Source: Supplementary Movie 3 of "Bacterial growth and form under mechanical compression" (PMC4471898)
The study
The authors squeeze living E. coli in a microfluidic device, where air pressure pushes a soft PDMS layer down onto the cells, and examine their growth, shape, division and synthesis of protein, DNA and cell wall. Micropillars on the cover glass (6 µm in diameter, typically 0.8–0.9 µm high, in a hexagonal pattern) set how far the layer can descend. Fresh LB medium flows through at 37 °C.

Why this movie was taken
It belongs to the check on protein synthesis. The cells should be strain WM3497 (MG1655 background), carrying a plasmid that expresses freely diffusible GFP, induced with IPTG. Left panel: phase contrast. Right panel: GFP fluorescence (green) of the same field. The regularly spaced round objects with bright halos are presumably the micropillars; they are not labelled. No clock or scale bar is printed. The methods give one image every 10–12 min during compression, but the exact times of these 8 frames, and whether the first precedes compression, are not stated.

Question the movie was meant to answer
What happens to the GFP fluorescence of the cells over time under compression?

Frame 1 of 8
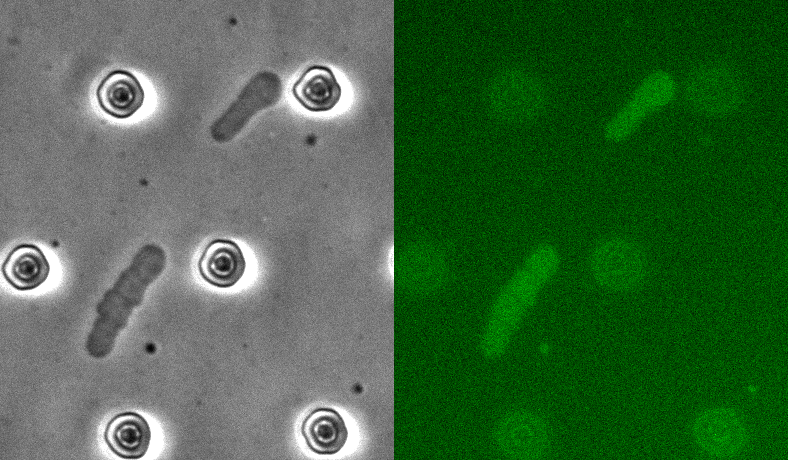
Two E. coli cells lie between the micropillars, each a turgid rod whose peptidoglycan wall normally holds it to a width near 1 µm while it elongates. Ribosomes in the cytoplasm translate the plasmid's IPTG-induced gfp message, and the folded, matured GFP diffuses freely through the cell. Its brightness therefore reflects a balance: synthesis and maturation raise it, while dilution by growth, bleaching and leakage lower it. The experiment asks whether cells squeezed under PDMS keep making protein.

Both cells already look flattened. If the ringed objects are the 6 µm pillars, the cells are roughly 3–4 µm wide; if the pillar spacing matches the study's other recordings, they are nearer 2–3 µm. Either is well beyond a normal rod. The upper cell is broader at the end beside a pillar, and the longer, lower cell has a lumpy outline. In the study's timed recordings, cells a few minutes into compression are still smooth-sided and lumps appear only after tens of minutes, so this pair has probably been compressed for some time, though the frame cannot prove it. The wall has probably yielded or grown unevenly.

GFP is present but weak, about twice the glow at the pillars. It fills each cell fairly evenly to the poles, with no clear dark septum crossing either one, as expected for a soluble protein in a continuous cytoplasm. This low starting level leaves room to detect new synthesis; one frame says nothing yet about its rate.

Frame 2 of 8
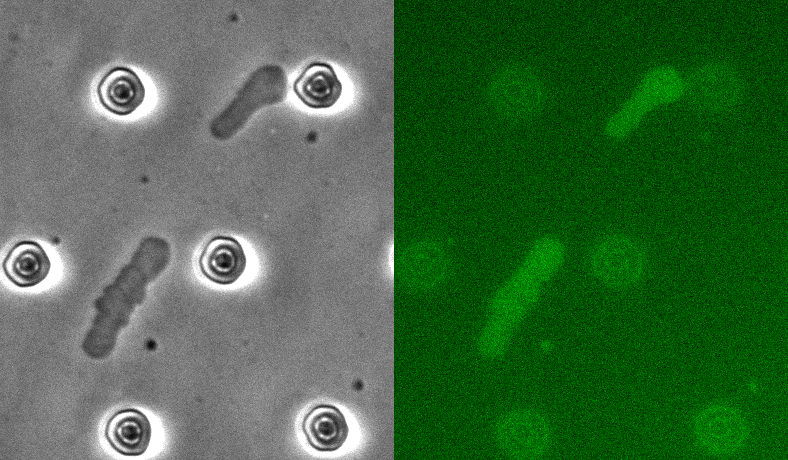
Both cells keep growing under the ceiling, each gaining nearly a fifth in area by lengthening and widening together, rather than elongating as a uniform cylinder. The upper cell grows almost only at the end facing the pillar, which becomes a broad, blunt lobe while the opposite pole stays narrow and fixed. The lower cell extends at both ends, and its mid-cell bulges become more pronounced. Probably peptidoglycan insertion is no longer confined to the usual rod pattern, so turgor pushes out the weaker or faster-growing patches. Simple squashing could also spread a cell, but it would thin it and lower its GFP signal per area.

Instead, GFP is at least as bright as before and slightly brighter in the upper cell, notably in its widened end. With a larger area too, total GFP has probably risen, which favours continued translation, or maturation of GFP already made, outpacing dilution. The brighter end may simply be thicker. Neither cell has visibly divided.

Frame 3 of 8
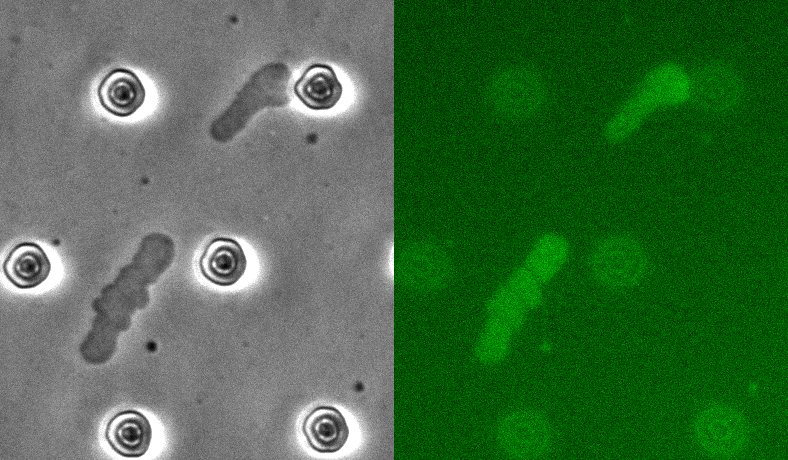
Both cells keep growing, each by about another sixth in area, and unevenly. The upper cell puts most of its new area into the blunt end, which spreads toward the pillar and broadens along the side facing it, while its far pole stays almost fixed and narrow. The pillar may prop the PDMS up slightly, so the cell could be expanding where it is squeezed least. A taller gap would also explain why GFP is brightest in that lobe, since more cytoplasm would lie in the light path; the pillar's own glow may add a little. In a continuous cytoplasm, freely diffusing GFP should even out within seconds, so the difference more likely reflects thickness than local synthesis.

The lower cell lengthens at both ends and swells at its upper end, keeping its mid-cell bulges. A narrow GFP dip of roughly a fifth now sets off that end, probably a constriction or early septum. GFP per area rises modestly in both cells as area grows, so production at least matches dilution and bleaching.

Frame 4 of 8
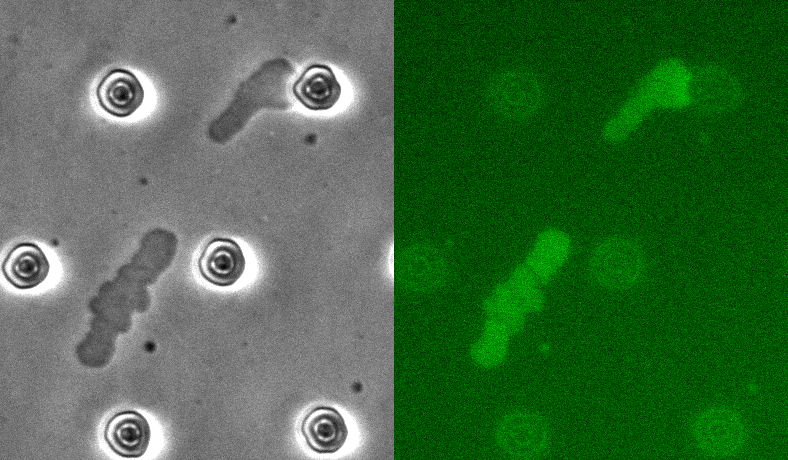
Both cells are accumulating GFP faster than growth dilutes it. The signal per area rises by about 12% in the upper cell and 17% in the lower while each cell also gains over a tenth in area, and the glow at the pillars and the background barely change, so brighter illumination is an unlikely cause. Ribosomes are therefore probably still translating under compression, although maturation of GFP made earlier could contribute, and a shift in cell thickness cannot be ruled out.

The upper cell's blunt end has reached the pillar and seems to mould against it: its leading edge turns concave and a corner pushes out along the pillar's side. Turgor is probably driving soft, growing wall into whatever space remains.

The lower cell lengthens slightly at both ends, and its bulges sharpen. The GFP dip below its upper end persists and is now clearer, and the end lobe is brighter than the middle of the cell just beyond it. Soluble GFP should level out quickly across an open cytoplasm, so this step strengthens the case for a constriction or septum there. Whether the cytoplasm is actually separated is unknown; a thickness step with a membrane fold or a thin neck would look similar.

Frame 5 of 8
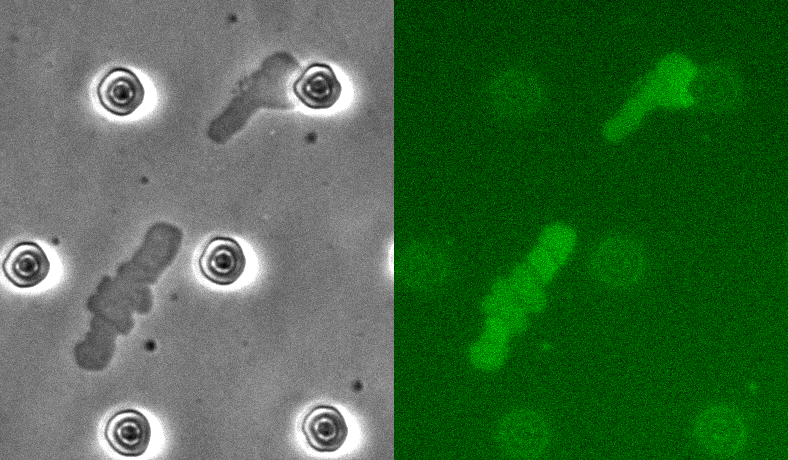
A cluster of small, bead-like bodies appears on the upper cell's flank away from the pillar, where the narrow part meets the broad lobe. They could be blebs of membrane pushed out through a weak patch of wall, but shed outer membrane or clinging debris would look similar. The cell body keeps its GFP, so it has not lysed; a rupture that stayed open would drain this small soluble protein quickly. Any GFP in the beads cannot yet be separated from the glow of the cell beside them. The lobe meanwhile grows further around the pillar, deepening its concave face, while the narrow pole stays nearly fixed.

The lower cell extends at both ends, a little more at the upper one, and its mid-cell bulges become more distinct lobes, as if growth continues in patches with the creases between them held back. GFP steps up or down across some of these creases, with the ends brighter than the middle, so exchange between lobes may already be restricted, unless they differ in thickness.

GFP per area rises slightly in both cells despite this expansion, again favouring continued production, although the gain is smaller than in the previous interval.

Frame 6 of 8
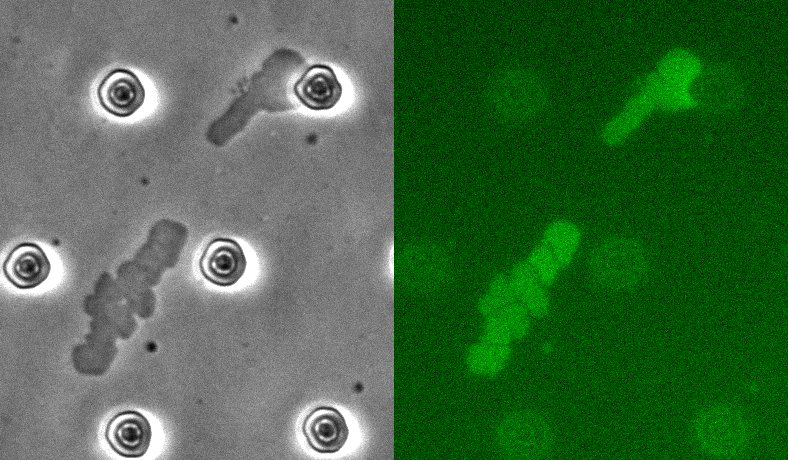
The lower cell goes on growing into separate lobes. Both its ends advance a little, its mid-cell bulges push further out, and the creases between them cut deeper. A small pale spot now shows in phase contrast amid these lobes, where several creases meet, perhaps where in-growing envelope thins or displaces the cytoplasm, though a vacuole-like pocket is possible. GFP now dips at several creases, so the dip noted earlier may be one of many folds or septa rather than a single midcell division. Whether any of them seals off a compartment cannot be told here.

The upper cell draws its corner out further along the pillar, while its narrow pole barely moves. The bead-like bodies persist, and a faint GFP signal now accompanies them, above that beside other stretches of flank. They may therefore be small cytoplasm-containing blebs, although some debris in the field also glows weakly. The body stays full of GFP, so any envelope damage has not caused lasting leakage.

GFP per area rises by about a tenth in the upper cell and holds in the lower, while the background stays level and the pillar glow dips slightly. Since both cells enlarge by roughly a tenth or more, total GFP climbs in each, so production exceeds bleaching and loss.

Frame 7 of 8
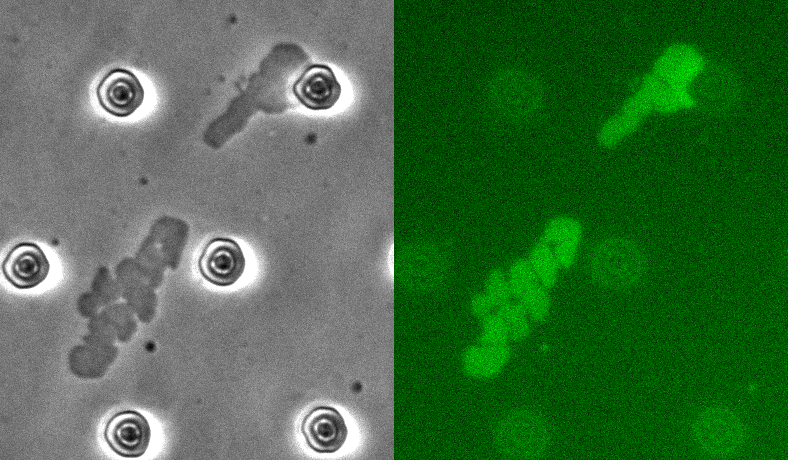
The lower cell is being partitioned from within as it grows. Creases that were shallow GFP dips now run as dark lines between most lobes, and some reach far into the cell; the pale spot among the middle lobes lengthens into a slit. A new pale spot near the cell's upper end in phase contrast coincides with a local GFP gap, so cytoplasm is missing or thinned there. Most likely septa are forming at unusual places and their two sides are beginning to part, although in-folded envelope remains possible. In the study's A22-treated cells a similar pale spot opens among several indentations as a flattened cell splits into separate lobes, and E. coli grown flat in shallow channels still divides, despite irregular shapes and disordered Min oscillations (PMC4601790). Without a membrane marker or a bleaching test, I cannot say which lobes are sealed, and none has moved away.

The upper cell now shows a similar faint GFP crease between its brighter blunt end and the rest, plus a slight waist in its narrow part. Some bead-like bodies remain at its flank with weak GFP; two other dark specks now lie farther out, perhaps shed from the cluster. The body shows no obvious GFP loss.

GFP per area rises in both cells, by about 19% in the upper and 12% in the lower, while they enlarge by a tenth or more. The pillar glow and background also brighten by about 5%, so illumination or focus may supply part of this step, but not all of it. This again favours continued protein production, though local thickness still contributes uncertainty.

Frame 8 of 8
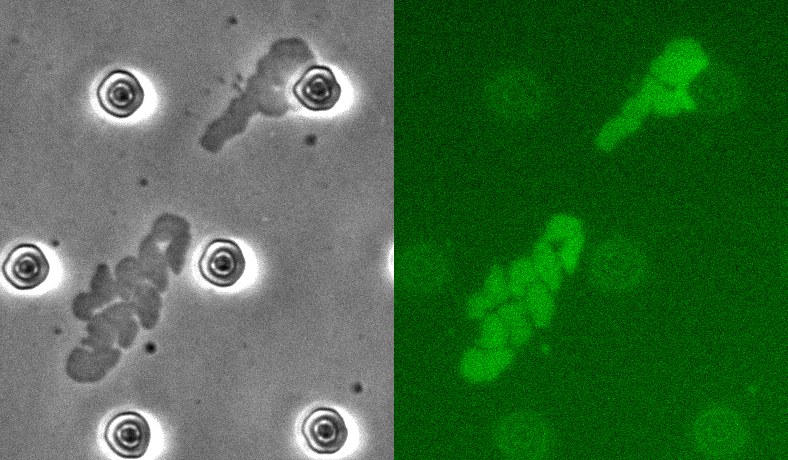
Partitioning and growth advance together: the lower cell adds about a sixth to its area while its lobes come apart. The GFP gap near its upper end opens into a distinct hole, pale in phase contrast, with the end lobe hooked around it, and the slit among the middle lobes widens and nears the edge. GFP falls to about a third of the lobe level in these gaps, so little or no cytoplasm spans them. Neighbouring lobes also differ: the side lobes are among the darkest in phase contrast yet hold less GFP than the similarly dark hooked lobe. Thickness alone does not easily explain that, so at least some lobes have probably stopped exchanging cytoplasm. Misplaced septa splitting apart, with medium or periplasm filling the gaps, now look more likely than simple folds, although a vacuole-like pocket remains possible. No lobe drifts free, but the PDMS would hold separated daughters in place, so completed division is unproven.

The upper cell opens a similar gap beside the pillar while its lobe spreads around it and its narrow pole advances slightly.

GFP per area dips by 8–10% in both cells, and the pillar glow falls by about the same fraction, so illumination or focus probably explains the dip rather than lost GFP. Over the whole movie, both cells more than double in area and end brighter than they began, which favours continued protein synthesis under compression, despite uncertain thickness.

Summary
Compressed *E. coli* keep producing cytoplasm and envelope, but they lose the rod shape that wall synthesis normally maintains. Ribosomes translate the IPTG-induced *gfp* message, while turgor probably pushes yielding or growing wall into the space left beneath the PDMS. Only frame numbers give the timing. If the frames are consecutive at 10–12 min, they span about 70–84 min.

In frame 1 both cells are already unusually wide and one is lumpy, so compression has probably been under way for some time, and their GFP is weak. Through frames 2–3 the upper cell broadens toward a pillar, the lower cell's bulges grow, and a first GFP dip sets off its upper end. In frame 4 GFP per area rises clearly. Through frames 5–6 the upper cell moulds around the pillar, small beads appear on its flank, and creases deepen in the lower cell. In frames 7–8 GFP-poor creases divide the lower cell into many lobes, and pale gaps open in both cells. The upper cell's area grows about 2.2-fold and the lower cell's about 2.5-fold or slightly more. Neither cell shows lasting loss of GFP, and no lobe drifts free.

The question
GFP fluorescence increases over the movie. Above background, GFP per area ends about 60% higher in the upper cell and 40% higher in the lower; with their larger areas, total GFP rises between three- and fourfold in each. The lower cell's largest step is at frame 4 and the upper cell's at frame 7, although the pillars brighten slightly at frame 7 too. At frame 6 the upper cell still gains while the lower holds. The small fall at frame 8 matches a fall in the pillar glow, so it is probably optical. Across the movie the pillar glow declines by about 15%, so a brighter lamp does not explain the rise.

The movie answers the fluorescence question clearly and supports continued protein synthesis without proving it. A GFP variant in other *E. coli* matured in about 5 min (PMC3796512); if the one here is similar, old immature protein could not feed so large a rise for so long. Unknown thickness, an uncertain start of compression, only two cells and no uncompressed or translation-blocked control limit the inference.

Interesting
First, the lower cell becomes a cluster of lobes separated by GFP-poor creases that open into gaps (frames 6–8), and neighbouring lobes hold different GFP levels. The study's A22-treated cells split in a similar way, so misplaced septa are more likely than folds, but sealing is not shown. Photobleaching one lobe would test continuity, and labelled FtsZ with a membrane dye would distinguish septa from folds.

Second, the upper cell expands most beside a pillar and wraps around it, while its opposite pole barely moves until late. A taller local gap might permit growth there, though chance is possible with one cell. Many cells at varied distances from pillars, with fluorescent D-amino acid pulses and measured gap height, would test this.

Third, the lower cell loses about half its phase contrast, mostly by frame 6, while its GFP per area rises; the upper cell's narrow part hardly pales. The lower cell's cytoplasm may be thinner or less dense, which would strengthen the case for synthesis there. My confidence is low, because focus and halos affect phase, and the upper lobe lies in the pillar's halo. Quantitative phase imaging plus confocal height measurements would test it.

